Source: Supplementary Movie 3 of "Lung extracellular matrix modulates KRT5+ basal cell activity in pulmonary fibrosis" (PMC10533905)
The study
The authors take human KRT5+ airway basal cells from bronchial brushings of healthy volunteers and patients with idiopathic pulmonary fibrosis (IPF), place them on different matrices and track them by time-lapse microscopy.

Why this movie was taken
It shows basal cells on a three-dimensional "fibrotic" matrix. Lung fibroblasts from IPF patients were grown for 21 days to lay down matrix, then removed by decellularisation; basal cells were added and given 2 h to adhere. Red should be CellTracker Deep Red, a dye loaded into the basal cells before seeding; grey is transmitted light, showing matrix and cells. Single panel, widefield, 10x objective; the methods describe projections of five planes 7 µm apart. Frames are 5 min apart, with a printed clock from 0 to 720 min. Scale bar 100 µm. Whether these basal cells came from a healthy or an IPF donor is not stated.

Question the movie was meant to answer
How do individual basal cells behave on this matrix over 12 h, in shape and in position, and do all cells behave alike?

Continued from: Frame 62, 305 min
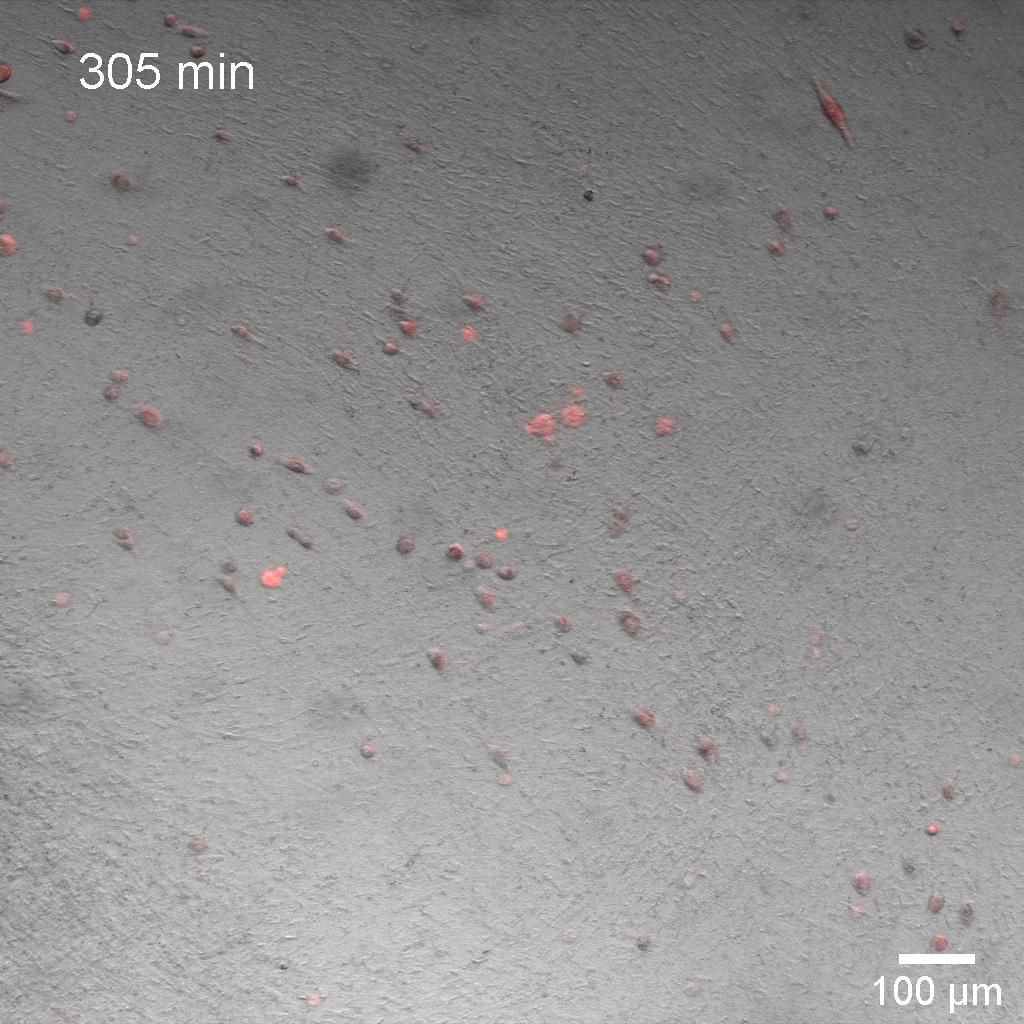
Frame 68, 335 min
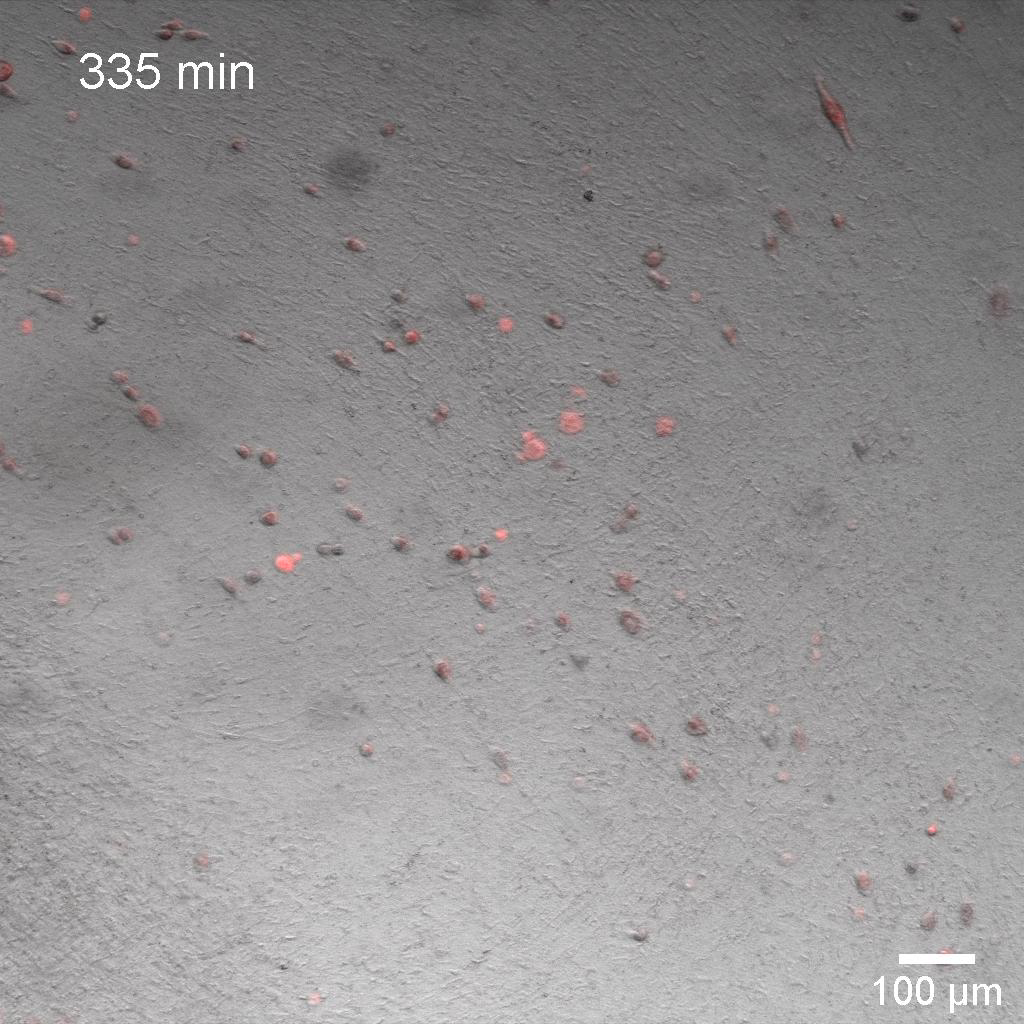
The motile basal cells share an axis of travel but not a heading. In the upper left, three cells crawl 23–28 µm toward the lower right, while another farther right goes about 39 µm the opposite way. That supports contact guidance by the visible matrix grain without an overall attractant.

At the left, the almost unlabelled cell that has been round for about an hour splits into two touching bodies between 325 and 330 min. Division is likely, though fragmentation of a dying cell is possible.

On the diagonal chain, a spindle advances steadily at about 1.3 µm/min and rounds up on reaching its neighbour around 315–320 min. The neighbour, stationary until then, moves about 16 µm ahead of it, so contact may trigger movement by pushing or repolarisation. Lower down, the two approaching cells reach their resident and form a tight cluster. The weakly labelled sister pair travels about 42 µm and becomes clearly dumbbell-shaped.

The lower-left lobed body holds until 325 min, then shifts about 28 µm with its small lobe still ahead, unlike rolling. A bright round cell above mid-field jumps at the same time in a similar direction while crawlers do not. Blurred, labelled bodies also cross the lower edge at 325–330 min and are gone by 335 min, so a brief flow acting on weakly attached bodies is likely.

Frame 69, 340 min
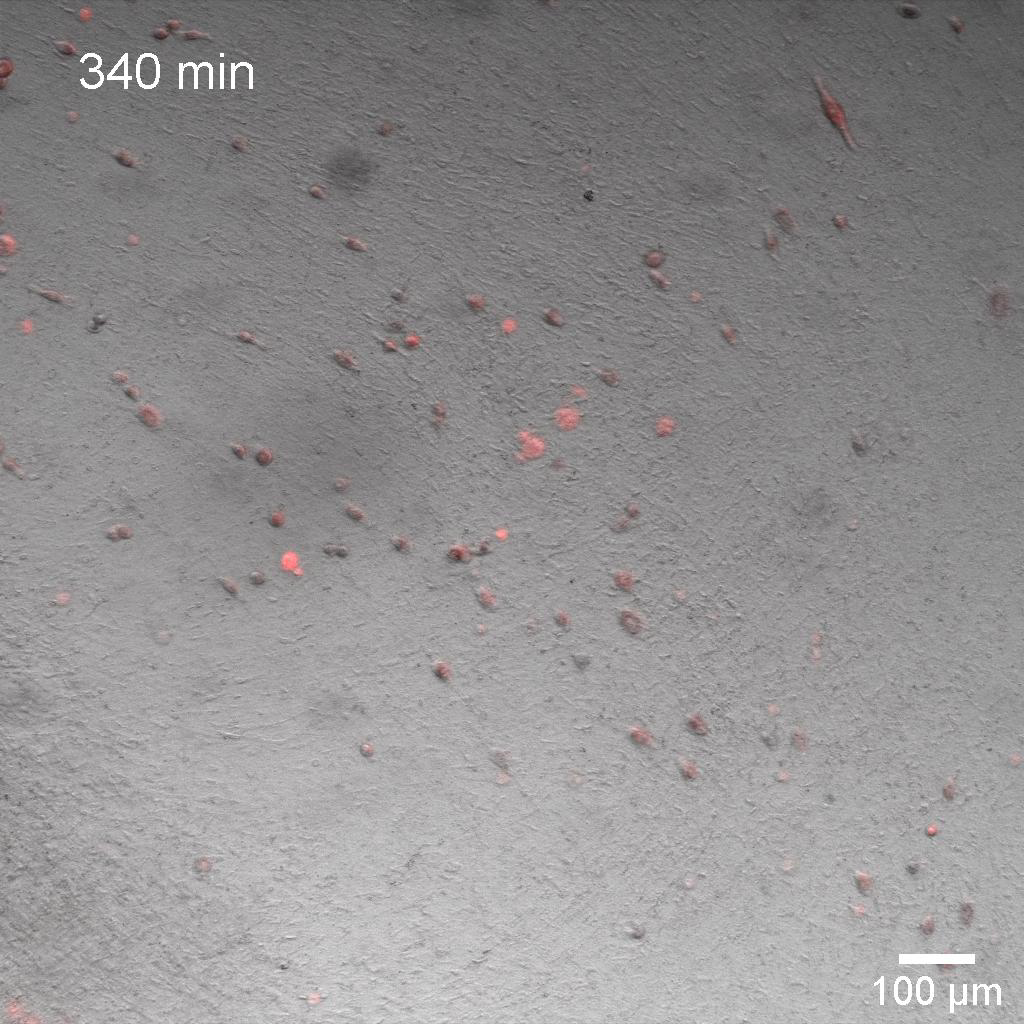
The motile basal cells keep their individual headings through this 5 min step. Just above the lower-left lobed body, one compact cell slides about 10 µm to the right (roughly 2 µm/min), while the two cells of a nearby pair shift 6–7 µm the opposite way with their spacing almost unchanged. Drift cannot produce both, and the pair's matched movement suggests coupling or a shared matrix track. Spindles on the grain nearby barely move. The dim dumbbell advances about 8 µm along its axis with its waist still clear, again favouring a pair.

The lobed body swings its small lobe from upper right to lower right while its main mass shifts only about 5–7 µm. This is the same rotational sense as at 285–295 min, so intermittent pivoting, or a small cell circling a larger one, fits better than passive flow.

Labelled material appears at the bottom-left corner, probably another loosely attached cell or clump arriving; one frame cannot show how it moves.

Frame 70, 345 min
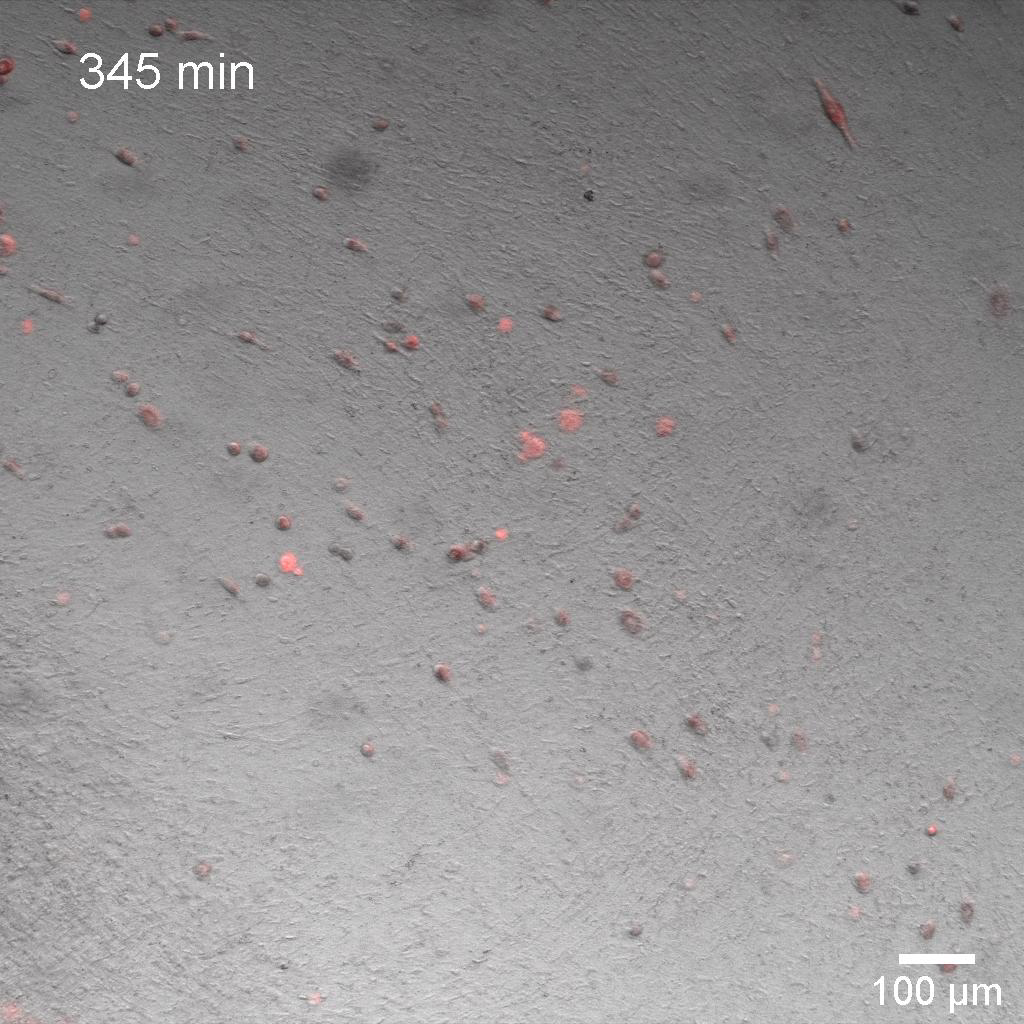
The motile basal cells keep both their speed and their headings, so front-rear polarity in this region now outlasts a single 5 min step. The compact cell above the lower-left lobed body moves another 9 µm or so to the right and slightly down, while the nearby pair continues about 6 µm the opposite way with its spacing unchanged. The pair's left cell rounds up as it moves, so an elongated shape is not needed for travel. The spindle below stays almost in place, while the weakly labelled round cell beside it moves about 8 µm away.

The dim dumbbell advances about 7 µm and its axis tilts toward the lower right. Turning while keeping its waist shows the two sister cells steering together.

The lobed body keeps its small lobe at lower right and barely shifts, so its pivoting has paused again. The labelled body at the bottom-left corner also holds its position over this step, so it is lodged or weakly attached, not simply carried past.

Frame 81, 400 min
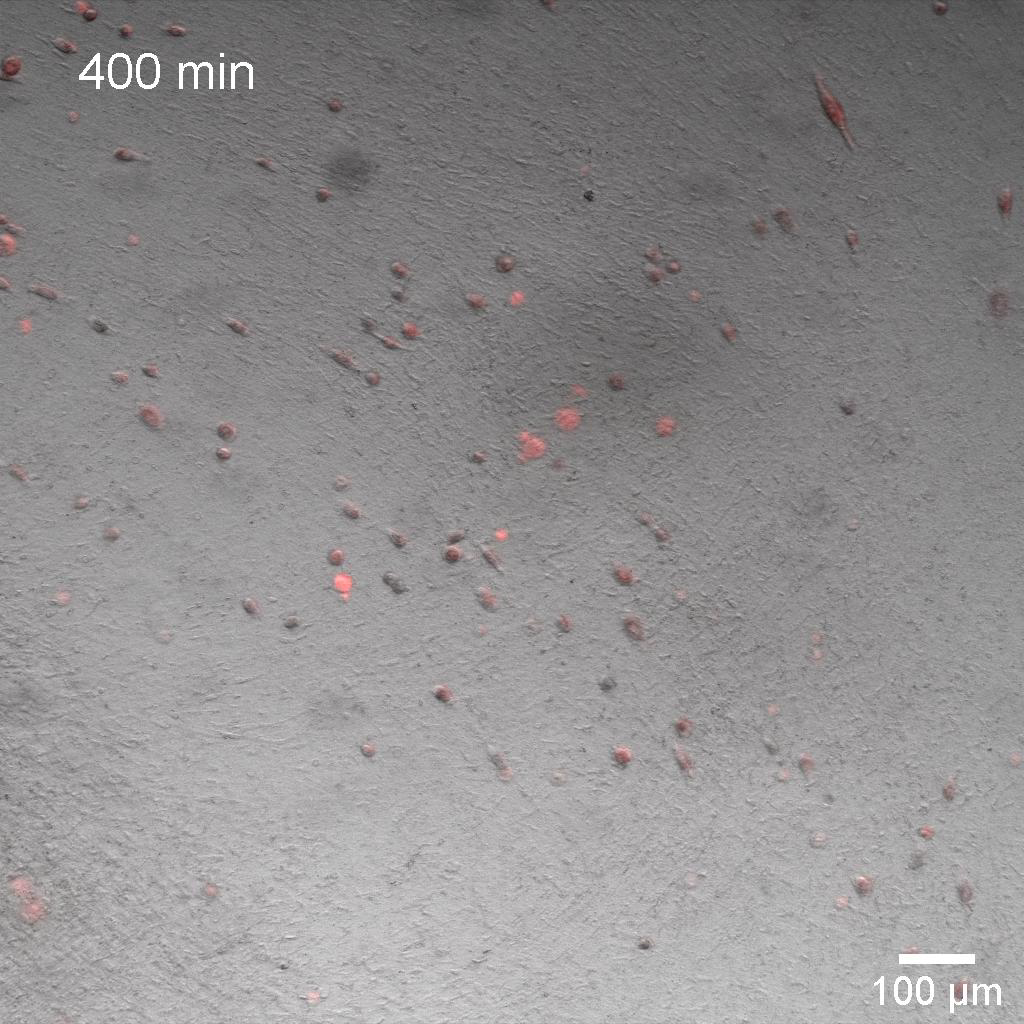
Two sister pairs come apart, each about 3.5–4 h after its division, while the motile basal cells keep travelling both ways along a common diagonal axis. The sisters left of the central lobed body separate by 355 min: one crawls about 90 µm toward the upper left and the other about 70–80 µm toward the lower right. The sisters at the left stretch apart at 365–375 min, one leaving toward the upper left. Oppositely polarised daughters would explain this without collision-driven repulsion, though neither is tested. The tight cluster on the lower diagonal chain also loosens: one cell leaves as a spindle while the resident stays.

The compact cell above the lower-left lobed body and the dim dumbbell each advance steadily, about 80 µm toward the lower right (about 1.5 µm/min). The lobed body covers a similar distance in the same direction, but moves 30 µm by 355 min, stalls until 370, then creeps on, its small lobe changing sides. Residents beside them barely move, so drift is excluded; a shared track or local towing is possible.

At the bottom left, two separate blurred bodies advance after 385 min. One covers about 100 µm and the other about 160 µm by 400 min, and they converge. That is too fast for these crawlers, so they are probably loosely attached.

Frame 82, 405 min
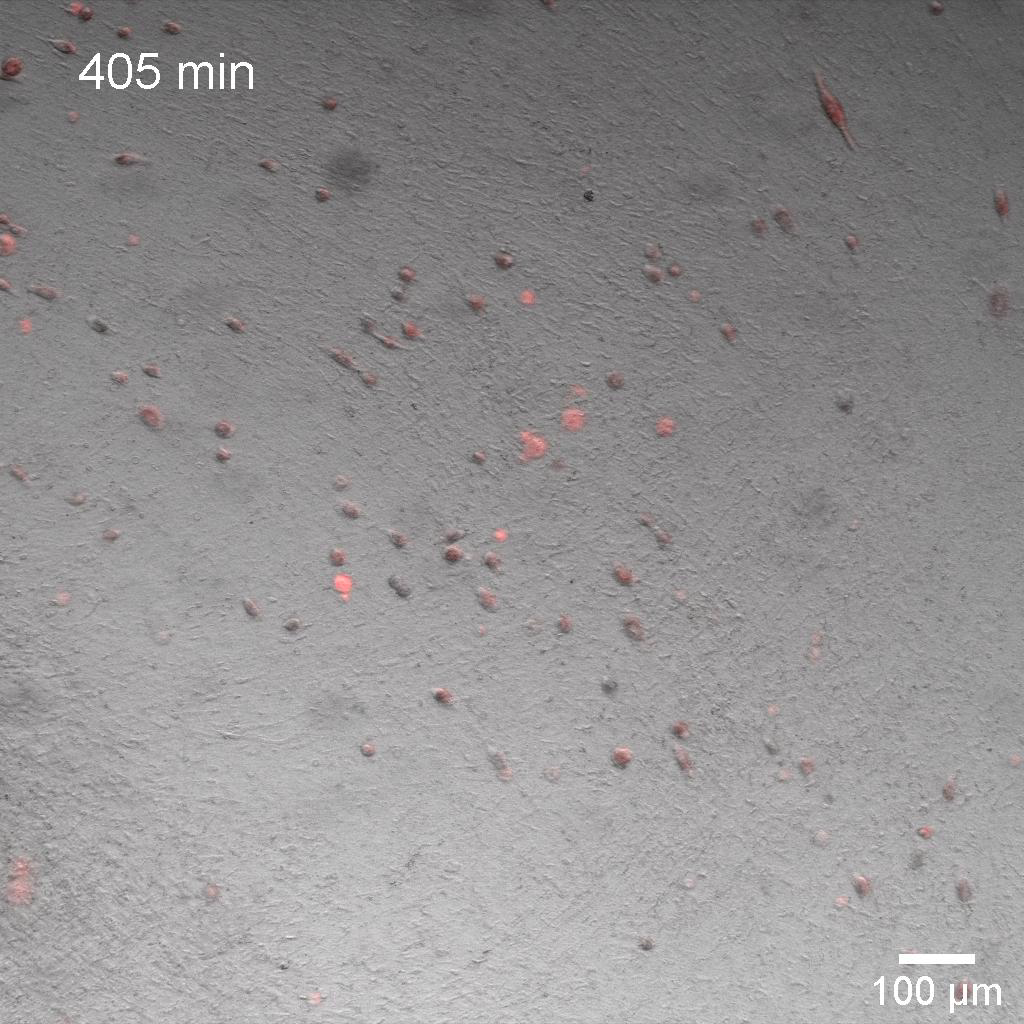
The motile basal cells keep crawling both ways along the grain. Near the top, two cells shift about 5–7 µm toward the upper left while another moves about 7 µm toward the lower right. At mid-field, one partner of a close pair moves about 10 µm down and right while the other stays.

The spindle that left the lower diagonal cluster becomes compact within 5 min, mainly by drawing in the end nearer the cluster while its outer end stays roughly in place. That fits rear release after protrusion, probably by actomyosin contraction, though neither adhesions nor myosin are labelled.

The dim dumbbell advances another 8 µm or so, its two sister cells distinct. The lower-left lobed body and the compact cell above it have nearly stopped, so towing by the dumbbell looks less likely.

A bright round cell above the central bodies moves about 15 µm, faster than most crawlers, beside a neighbour that holds. The two blurred bottom-left bodies slow to about 25–35 µm and now touch, one above the other, consistent with loose attachment.

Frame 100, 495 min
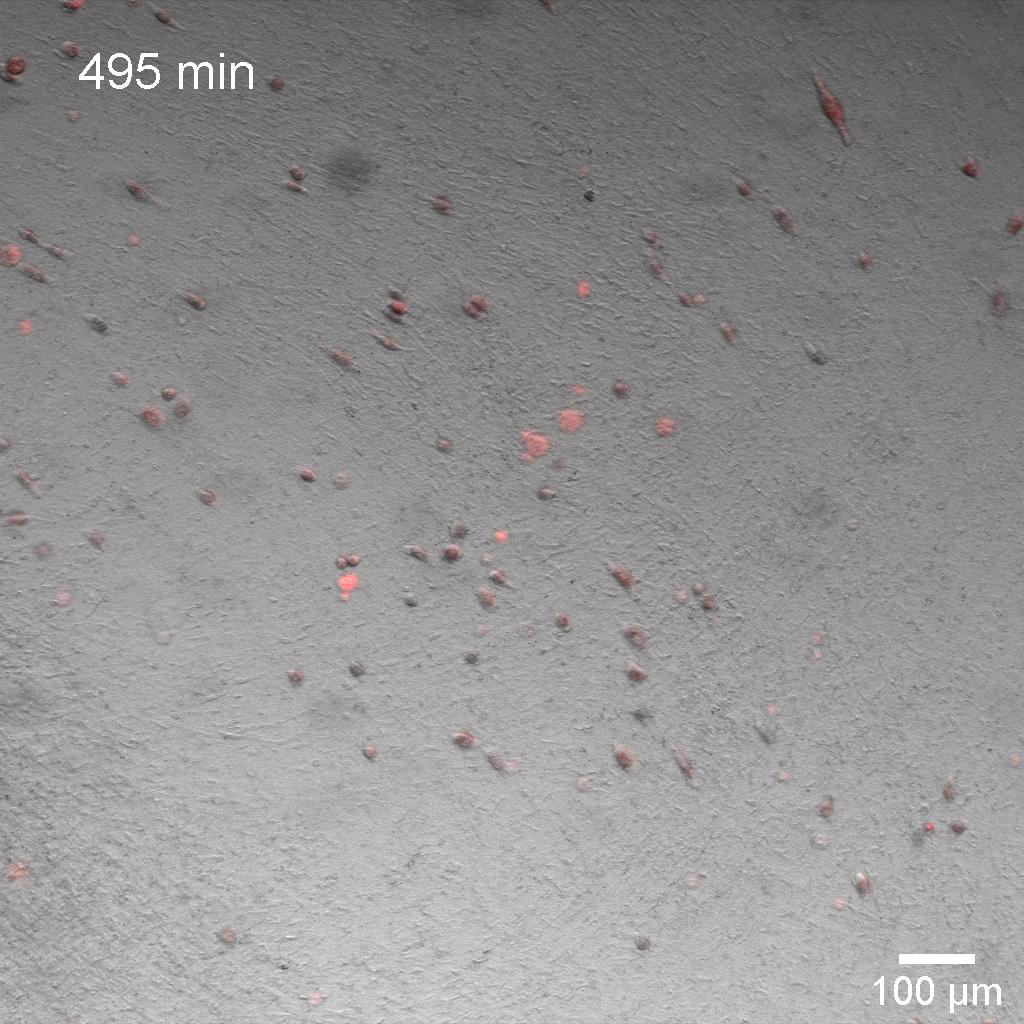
One basal cell probably divides. The compact cell above the lower-left lobed body, parked since about 400 min, stays round until 465 min, then becomes two smaller touching bodies by 470–475 min that persist at 495 min, with no second cell seen approaching. That fits mitotic rounding and cytokinesis, though chromosomes are unlabelled; its stall may have been preparation for division.

The dim dumbbell, a sister pair since about 150 min, finally separates after 465 min into cells about 60 µm apart by 480 min and 110 µm by 495 min, leaving in opposite directions along the diagonal axis most crawlers share. More than five hours of joint travel is far longer than abscission of a bridge should need, so adhesion probably helped hold the sisters.

Contact does not always repel, weakening my earlier suggestion. Below mid-field, two cells approach head-on, touch around 465 min and pass, keeping their headings. The sisters right of centre, probably born around 220 min, travel about 110 µm together. Single crawlers hold 1.1–1.5 µm/min over 90 min, while the upper-right spindle and the lobed bodies stay put.

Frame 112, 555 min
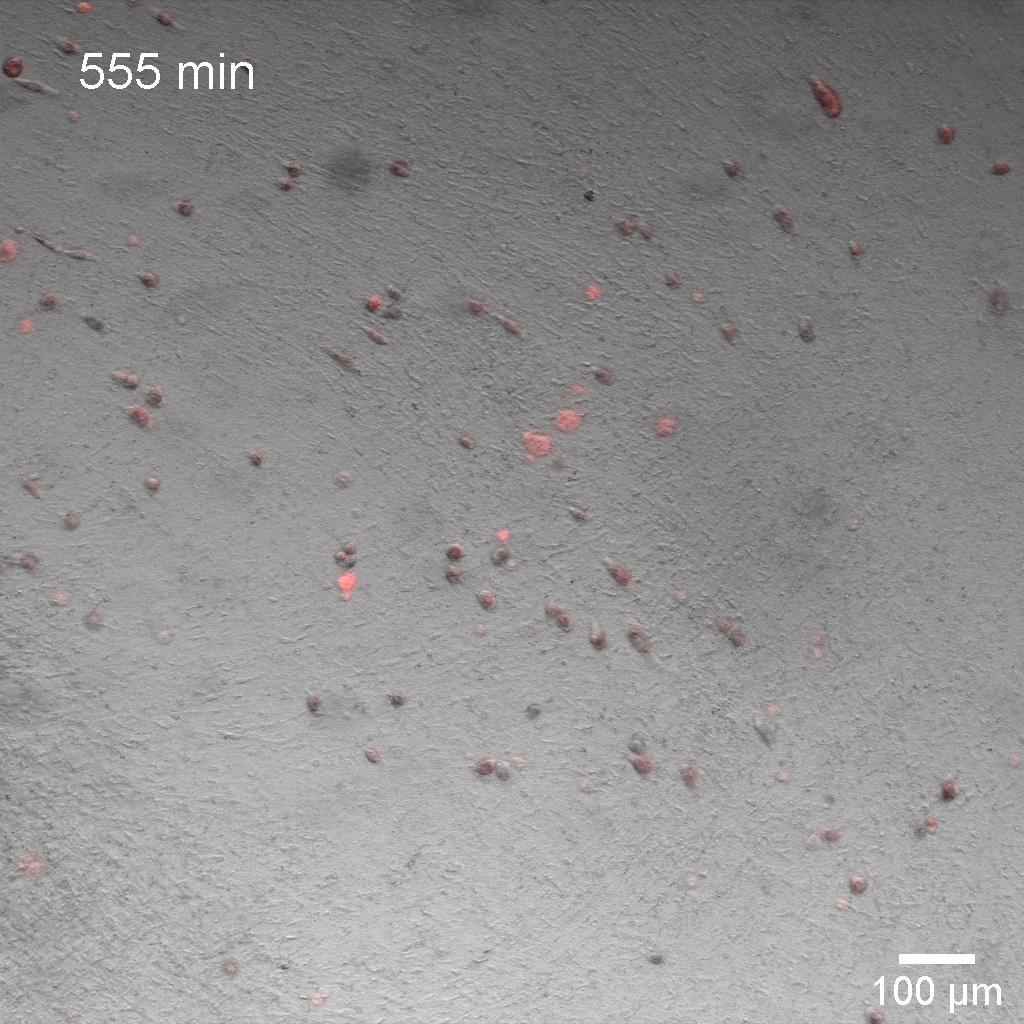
The motile basal cells treat residents as stopping places, not as nuclei for lasting islands. Below mid-field, one cell meets a resident, slides around it and emerges on the far side by 535 min, having gone about 65 µm, while the resident hardly moves. A little above, another crawls about 85 µm toward the lower right and docks against a stationary cell by 545 min. In the nearby trio, one cell leaves to the right as another arrives and settles below the resident. Weak adhesion between these cells would explain the turnover, though junctions are unlabelled.

The two probable daughters still touch about 75 min after they appeared. The third body now beside them is an immigrant that crawled about 95 µm from the right (about 1.6 µm/min), not another division.

The upper-right spindle shortens from roughly 100 to 65 µm by drawing in its lower tail while its upper end stays anchored. This resembles rear release, but it has brought little travel so far.

